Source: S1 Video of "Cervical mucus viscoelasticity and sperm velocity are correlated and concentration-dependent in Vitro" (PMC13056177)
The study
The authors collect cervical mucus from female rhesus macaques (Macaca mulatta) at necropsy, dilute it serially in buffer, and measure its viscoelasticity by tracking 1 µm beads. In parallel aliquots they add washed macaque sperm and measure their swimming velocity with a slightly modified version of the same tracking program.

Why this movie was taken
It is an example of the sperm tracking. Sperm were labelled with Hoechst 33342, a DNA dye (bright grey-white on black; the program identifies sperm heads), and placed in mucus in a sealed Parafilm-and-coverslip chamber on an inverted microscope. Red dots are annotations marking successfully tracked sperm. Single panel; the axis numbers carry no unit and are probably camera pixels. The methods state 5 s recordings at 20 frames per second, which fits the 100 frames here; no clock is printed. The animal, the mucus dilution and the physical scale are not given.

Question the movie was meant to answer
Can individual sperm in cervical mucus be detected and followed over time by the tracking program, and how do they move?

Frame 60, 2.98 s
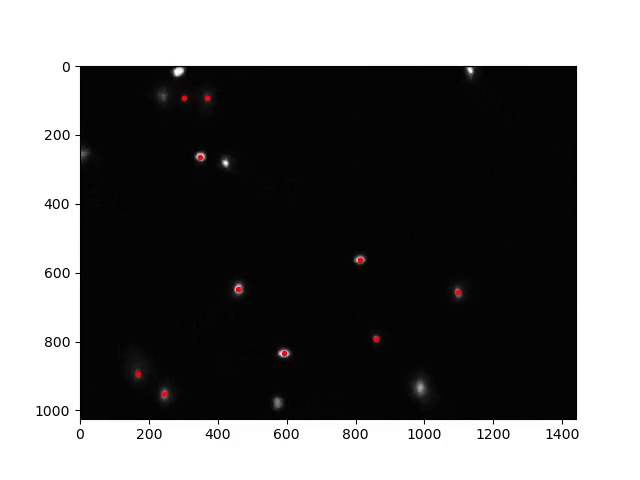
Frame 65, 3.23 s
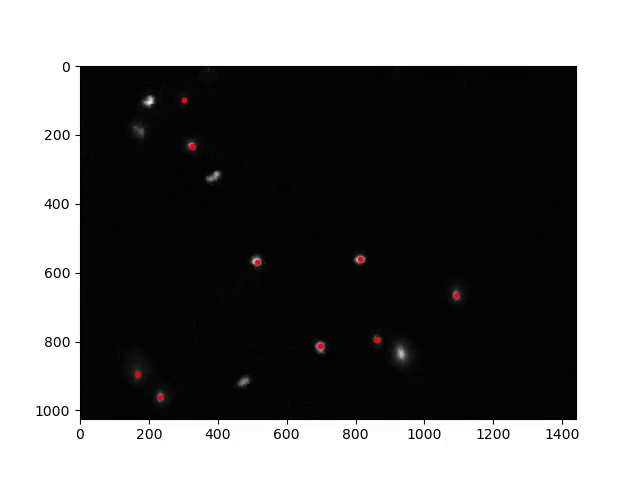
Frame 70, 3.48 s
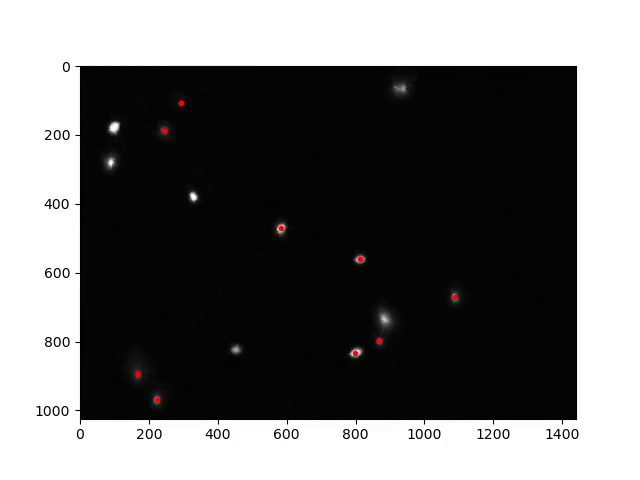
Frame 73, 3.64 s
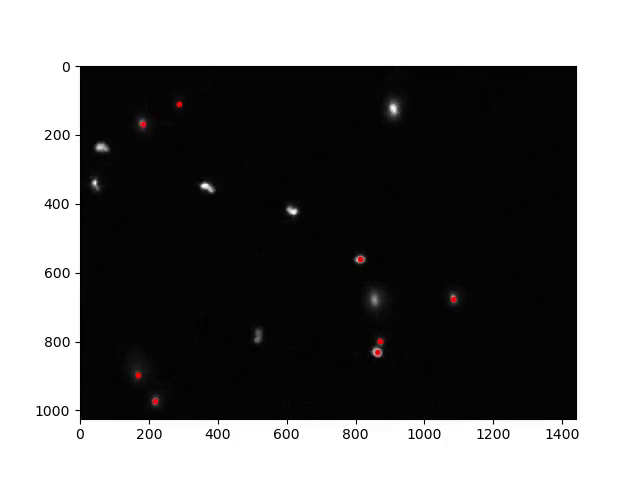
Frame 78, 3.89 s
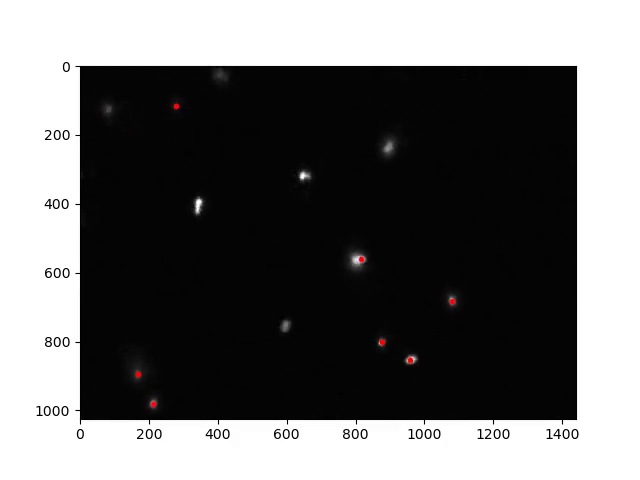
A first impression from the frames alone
A wide-beating sperm swims a nearly closed loop about 0.2 of the field height across in about 1.6 s, apparently a circling state the notes recorded only as heading changes. Seen: at 2.98 s the cell is near the lower edge heading left. By 3.38-3.48 s it has turned upward, from 3.54 to 3.99 s it runs right, from 4.14 to 4.39 s it goes down, and at about 4.55-4.70 s it passes close to its 2.98 s position, again heading left. It then starts to turn up again by 5.00 s. Side-to-side swings ride on this curve throughout. If it is the streaked sperm that left the crowded side at about 1.3 s, its course bent gently one way first and tightened later, like an inward spiral. Known: sperm with an asymmetric beat, or sperm that do not roll, swim in curves or circles. Inference: this cell changed from progressive to circling swimming inside mucus, so low net progress need not mean resistance from the gel or a weak beat.

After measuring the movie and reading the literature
One monkey sperm switches to swimming in circles
In a film of monkey sperm in cervical mucus, one of the vigorously beating sperm leaves a roughly straight course and swims just over one full circle, so it makes little net progress although its head keeps moving fast.

The tests that would settle the cause cannot be run: tail, body roll and depth are invisible, and there is no second movie. What follows concerns one cell.

The loop is real. I linked the lower zigzagging sperm in every frame from 27 to 100. From frame 52 to 92 nothing else lies within 130 units, so two sperm were not joined at the turns. Its averaged position at 4.6 s is 4 units from that at 2.98 s, after a nearly round circuit about a fifth of the field height, and a second circuit begins. The secure stretch alone turns 447 degrees, all clockwise on screen.

The first reader's inward spiral does not hold. Fits to the unsmoothed positions give the same radius, 102 to 107 units, early and late in the circling. Before it, the path weaves both ways with almost no net turn, then bends gently clockwise, then circles. That approach is likely but less certain, because blurred companions overlap the cell before frame 52.

Head motion did not weaken. Head speed rose from 559 to 731 units per second, averaged-path speed fell 12%, and one-second net displacement more than halved. Other sperm mostly do not do this: 14 of 17 other moving track fragments are nearly straight, and two other wide-beating cells wander instead. A stationary cell rules out drift.

Cause is inference. Non-rolling mouse and bull sperm circle, mucus-like fluid suppresses rolling in bull sperm without slowing them, and some bull sperm alternate between circling and wandering. The film fits that. But the cell was already wide-beating before it circled, the head swing is at the sampling limit, and its peak brightness is lower in the loop than before, so arrival at the glass is a live rival. That low progress need not mean a weak beat is supported here. That it need not mean gel resistance is not, since the fluid may be what stops rolling.

The paper does not describe circling. The cell is marked by the tracker in 0 of 74 frames, but about 10 of 18 other moving fragments also go unmarked, so this says nothing special about circling. This is a clean single example of a known behaviour; only the species and the native mucus are new in what I could search.

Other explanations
1. Arrival at the coverslip or slide, with surface circling and no change in beat: 25%. For: brightness change near the transition, then steady. Against: 14 of 17 other fragments are nearly straight. Depth unknown, so untested.
2. Fixed structural defect (bent neck or tail) or dye or light damage: 10%. Against: roughly straight early stretch, if the early identity is right.
3. Local mucus heterogeneity or a pocket: 10%. For: spread of bead viscosities in Fig 2A. Against: smooth circle of constant radius without stops; another cell (39) crosses the same region nearly straight, though perhaps at another depth.
4. Linking error for frames 52-100, stage drift or flow: under 5% together. The stationary cell stays within about 3 units. Wrong identity before frame 52: about 10%; this would remove the transition but not the loop.

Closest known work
Nearest: PMC13187331 (passages and one long section read): bull sperm in TALP + 1% polyacrylamide circle when rolling is suppressed; caffeine raises turning from 0.4 to 1.8 rad/s; some cells alternate circling and wandering. Same: circling, change of state, wanderers. Differs: bull, synthetic fluid, many cells over minutes; here one macaque cell, native mucus, no stated agonist, about 4 rad/s for about 2 s.
PMC8387022 (passages read): reversible change between progressive and circular swimming when viscoelasticity suppresses rolling; curvature scales with beat asymmetry.
PMC4354980 (passages read): non-rolling mouse sperm circle; sparse rolling switches direction.
PMC4667638 and PMC8249298 (abstract openings only): planar surface swimming; circular path from an asymmetric planar beat.
Left as new: only the species and fluid. My searches found no macaque record in native mucus, but older closed literature was not searchable.

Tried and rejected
Progressive tightening or inward spiral within the loop: rejected, unsmoothed radius stays 102-107. Tracker selectively missing the circling cell: not supported, many non-circling fragments are unmarked too. Two-cell splice: rejected for frames 52-100. Stage drift or flow: rejected. Smoothing artefact in the turn: rejected at sigma 1.5, 2 and 3 and with added jitter. A general circling habit or common cause: rejected, 14 of 17 fragments nearly straight. Beat frequency and micrometre scale: not measurable. Automatic linking broke or swapped some wide-beating cells, so those were hand-linked.

